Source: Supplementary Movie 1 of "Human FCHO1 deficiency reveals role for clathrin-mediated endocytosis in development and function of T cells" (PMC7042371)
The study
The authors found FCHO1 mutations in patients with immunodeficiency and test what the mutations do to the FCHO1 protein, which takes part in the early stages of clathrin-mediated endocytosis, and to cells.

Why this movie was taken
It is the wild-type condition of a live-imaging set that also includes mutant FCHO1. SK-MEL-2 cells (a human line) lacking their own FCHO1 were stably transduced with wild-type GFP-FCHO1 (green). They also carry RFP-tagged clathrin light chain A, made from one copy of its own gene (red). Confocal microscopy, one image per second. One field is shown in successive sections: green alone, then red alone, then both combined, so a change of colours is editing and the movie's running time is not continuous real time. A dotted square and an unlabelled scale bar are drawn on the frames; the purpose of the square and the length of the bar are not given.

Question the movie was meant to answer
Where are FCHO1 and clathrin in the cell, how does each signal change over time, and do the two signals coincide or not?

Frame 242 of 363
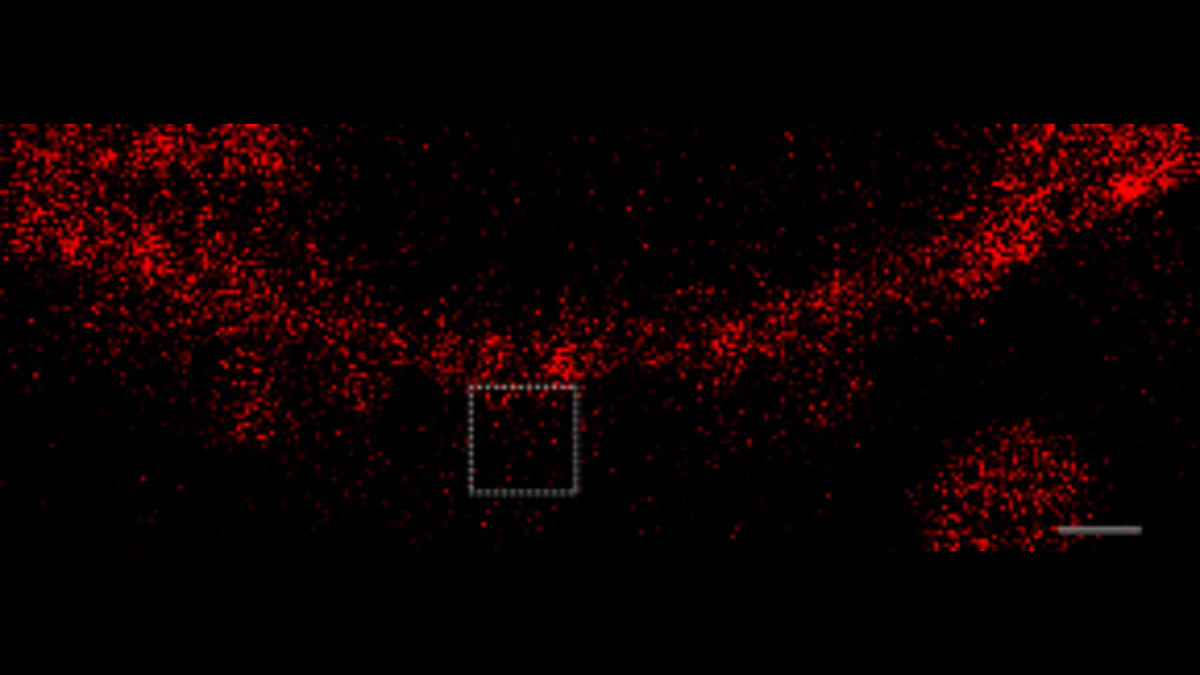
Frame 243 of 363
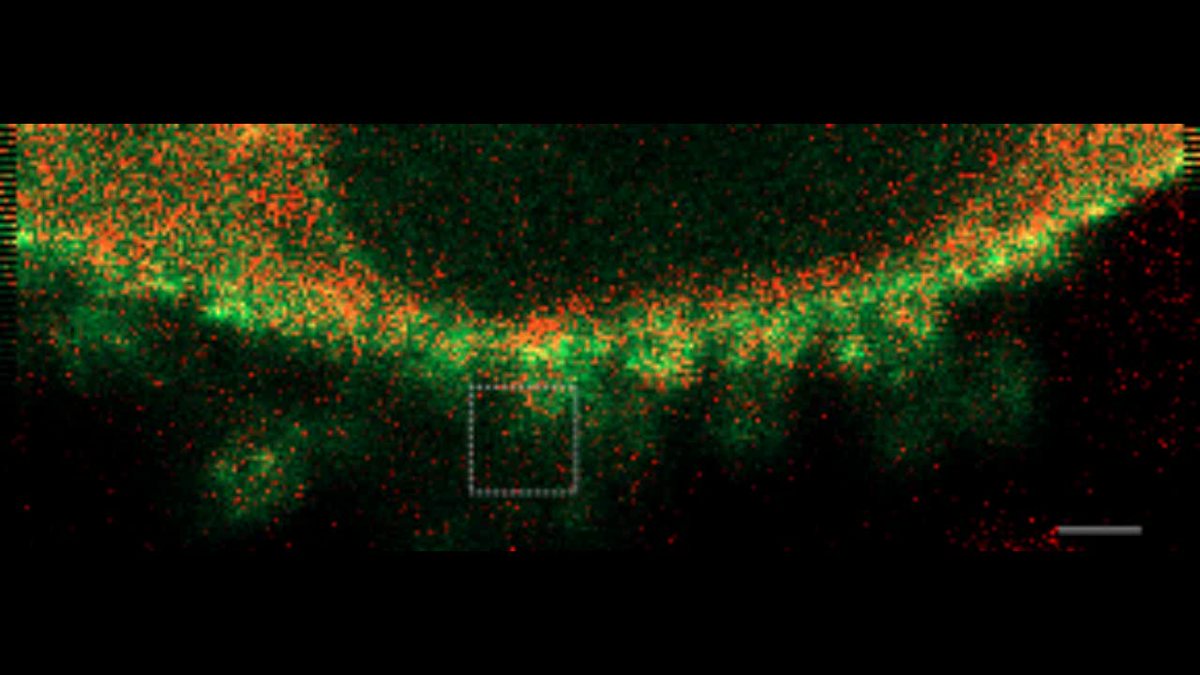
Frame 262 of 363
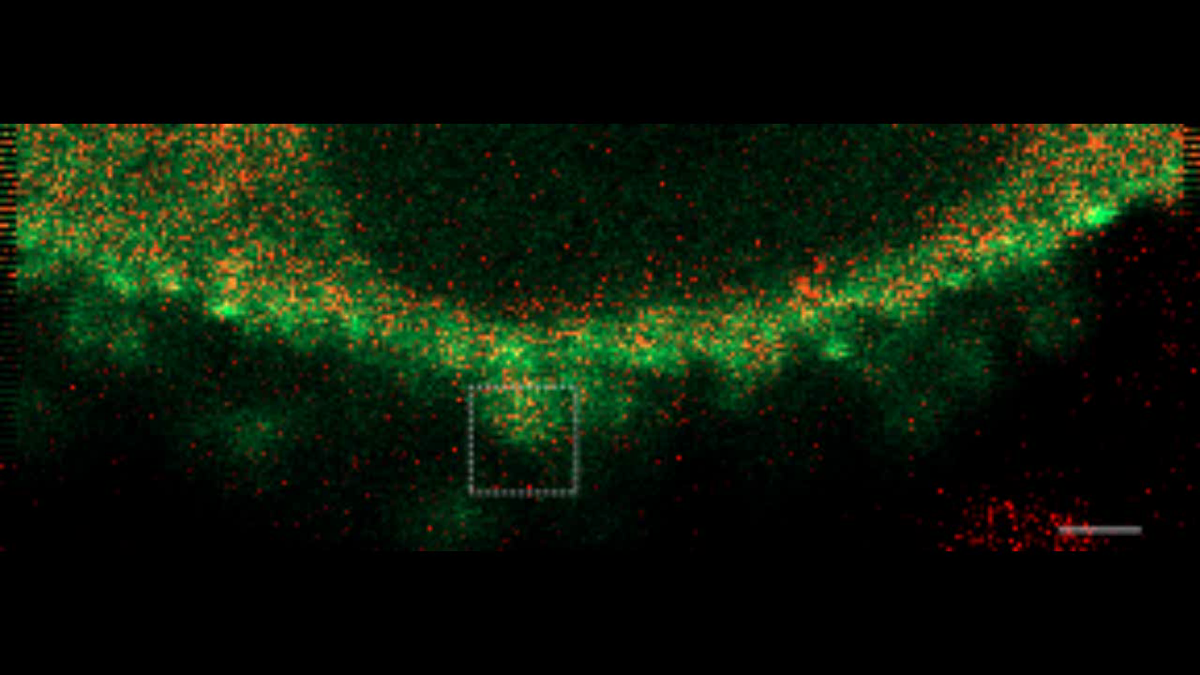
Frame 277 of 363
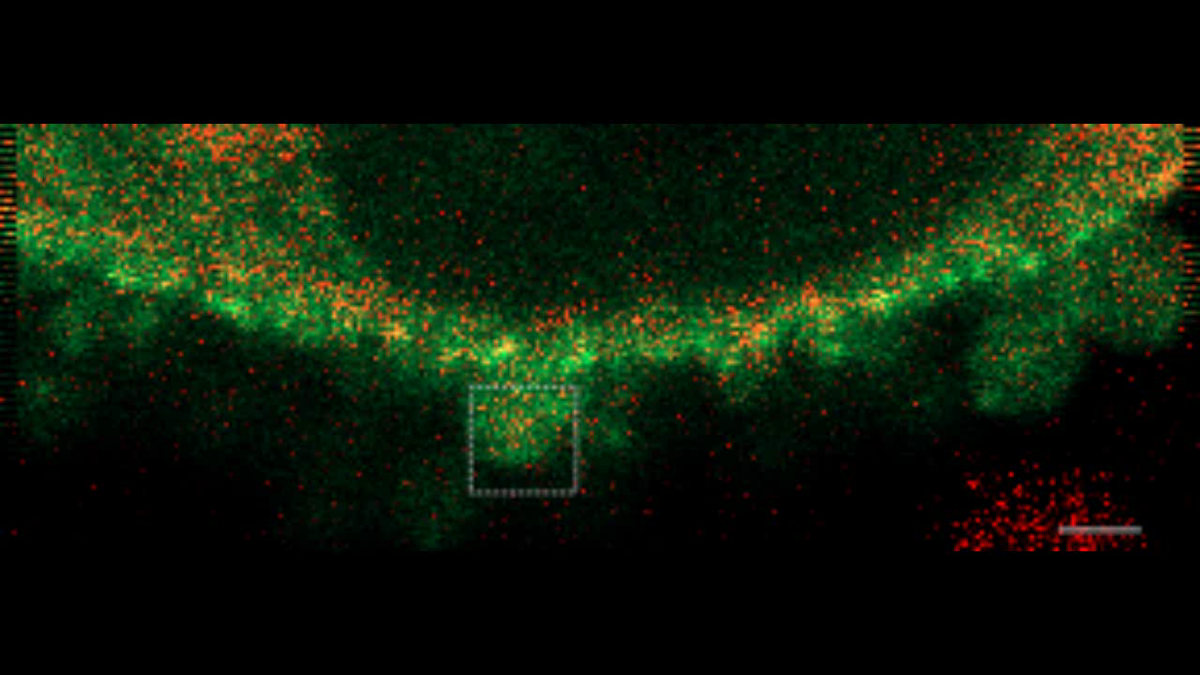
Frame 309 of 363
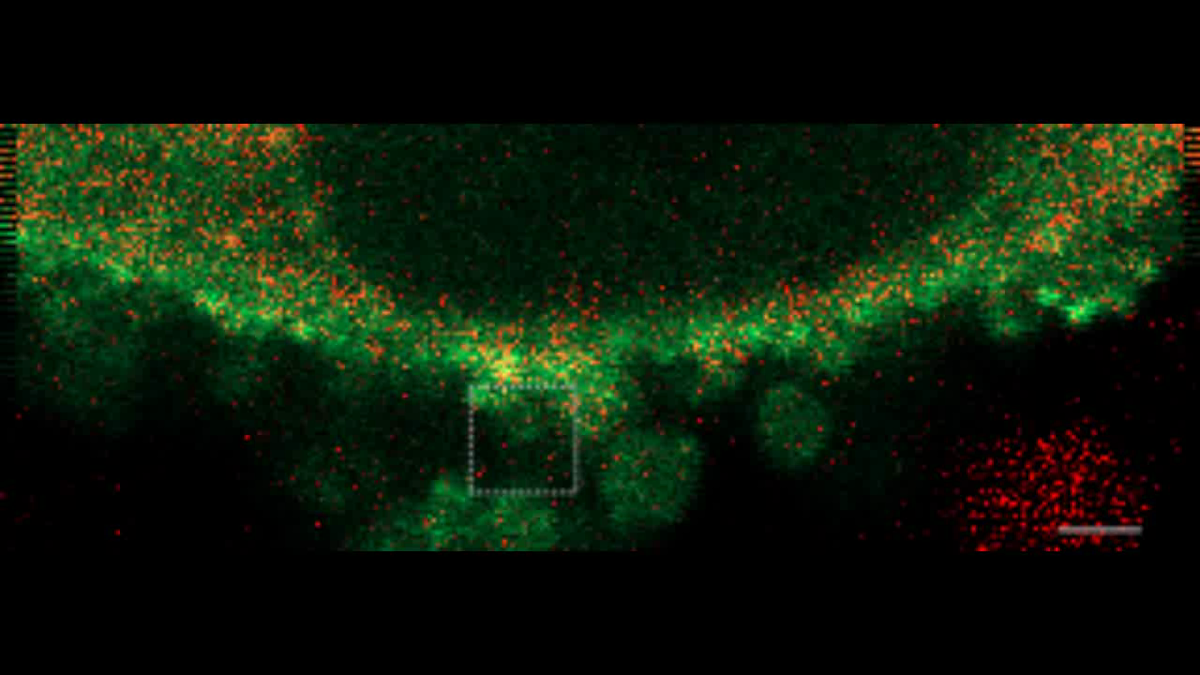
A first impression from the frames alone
A bright FCHO1 cluster sits at a bleb site before eruption and disperses as the bleb opens. FCHO1 concentrates into the brightest spot on this edge by frames 21-28. A bleb then opens beside it by frame 32, and the cluster weakens and is nearly gone by frame 48. FCHO1 later returns as edge clusters when the same bleb shrinks (frames 63-73). Cluster loss on expansion and gain on retraction would fit FCHO1 assemblies that hold slack or gently curved membrane and come apart when membrane is stretched or unfolded. In other cells high tension opposes coat formation. A causal link is a guess, and one eruption could be coincidence.

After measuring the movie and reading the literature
FCHO1 patch fades as one bleb erupts
At one of eight bulges that burst from the edge of one human cell, a bright patch of the endocytosis protein FCHO1 fell to ordinary brightness within seconds of the eruption, and FCHO1 returned on that bulge as it shrank; the other bulges did not show the same sequence.

The sequence was seen at 1 of 8 detected eruptions in one cell, and it did not repeat. No membrane dye, tension reading or z-section exists for this movie, so the mechanism is untested.

FCHO1 helps start clathrin-coated pits. The edge of this wild-type cell blebs: rounded bulges burst out in seconds, and some shrink within a minute. The first reader noticed a bright FCHO1 patch where a bulge was about to open, and its loss as the bulge grew.

That patch is real. It stands at about twice the cytoplasm and is the brightest or near-brightest margin spot from frame 15 to 31. The bleb appears directly beneath it at frames 29-30. The patch drops in a step best placed at frame 32 and is ordinary by frames 47-48. Cytoplasm brightness is steady and clathrin at the spot does not fall, though it is noisy. As this bleb shrinks, its rim over interior rises from 0.77 to 1.17 while the interior stays level.

Measurements against a general rule: FCHO1 before eruption was no higher than at random margin (p = 0.21; p = 0.56 without this event), and the average loss vanished without it. Across seven measurable eruptions FCHO1 changed by -0.73 here, by -0.06 to -0.22 in three and rose in three. Strong rim brightening appeared in 1 of 7 regions. The strongest eruptions came from FCHO1-rich margin, but those sites were about as bright at other times. The patch's 17-s duration is ordinary.

Measurements for a local link: its loss is the largest of 24 bright peaks followed for 20 s, though another without a detected eruption came close (0.67 vs 0.52), and only 0.2% of random windows lost as much. The event was chosen for being striking, so these overstate it.

I favour local disturbance of this patch by membrane detachment (about 45%), over coincidental turnover (27%) and changed membrane geometry or focus (24%). Supplementary Fig. 5 reports that wild-type FCHO1 closely follows a membrane stain, which keeps the geometry rival alive.

I found no mention of blebs in the source text, supplement or reviews, and the figures viewed do not show this bleb. The nearest paper opened shows FBP17 and Pstpip2 gathering at bleb bases on expansion and dispersing on retraction, with little FCHo2. What is left as new is the opposite order for FCHO1 in one bleb. Imaging FCHO1 with a membrane dye through many blebs would settle it.

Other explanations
1. Ordinary FCHO1/pit turnover that coincided, about 27%. For: 17 s lies within the 4-62 s range of other peaks (many cut off by the movie's end); a spot at x~503 lost 0.52 in 20 s with no detected eruption, and its 6-s fall (0.35) nearly matches this one (0.38). Against: largest loss of 24, starting at the eruption.
2. Geometry, focus or membrane amount, about 24%. Folded membrane would stack FCHO1 in the section, unfold in the bleb and fold again on retraction. For: rim brightening tracks shrinking area; the patch shifts about 8-10 px inward at frame 30; Supplementary Fig. 5 says wild-type GFP-FCHO1 almost perfectly correlates with the WGA membrane stain, and the movie has no membrane marker. Against: red does not fall, but clathrin is no membrane marker and is noisy.
3. FCHO1 patches mark or cause bleb sites, about 4%. The 4 strongest eruptions sat on brighter than random margin (1.94 vs 1.63, p = 0.0008; three without this event p = 0.007), but those sites were about as bright at other times (p = 0.16; 0.47 without this event), and the subset was chosen after the fact. Several equally bright patches had no detected eruption.

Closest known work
Nearest: PMC13213987 (opened, passages read). At HT1080 bleb bases FBP17 and Pstpip2 gather at onset of expansion and disperse during retraction; FCHo2 showed little or no enrichment. Same: curvature protein at a bleb base. Different: here FCHO1 is bright before onset, falls on expansion and returns on the rim in retraction. FCHO1 does not appear in the passages read. What is left as new: that order for FCHO1, in one bleb.
PMC8505629 (opened, passages read): stretch rapidly disassembles FBP17 and MTSS1L; FBP17 accumulates at bleb-based protrusions. Same general idea; different proteins, no single-bleb timing.
Abstracts only: PMC9054013, FCHO marks pit initiation sites, basis of the turnover rival; PMC9532848 and PMC7722716, tension alters or impedes clathrin coats; PMC8798043, FCHo2 self-assembly on membranes.

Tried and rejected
- FCHO1 patch as a predictor of bleb sites: rejected over 8 eruptions; apparent effect in the strongest 4 fails the time-shift test.
- Loss after eruption as a general rule: absent without this event; three of seven eruptions showed a rise (+0.18, +0.36, +0.44).
- Rim brightening on retraction as a general rule: strong in 1 of 7 regions, weak in a second.
- Splice, bleaching, saturation: no sign.
- Clathrin as a stand-in for membrane: too noisy.
- Mutant movies as controls: no comparable blebs.
- Eruption strength against prior FCHO1: rho 0.69, p = 0.06, n = 8, confounded by focus and window width.

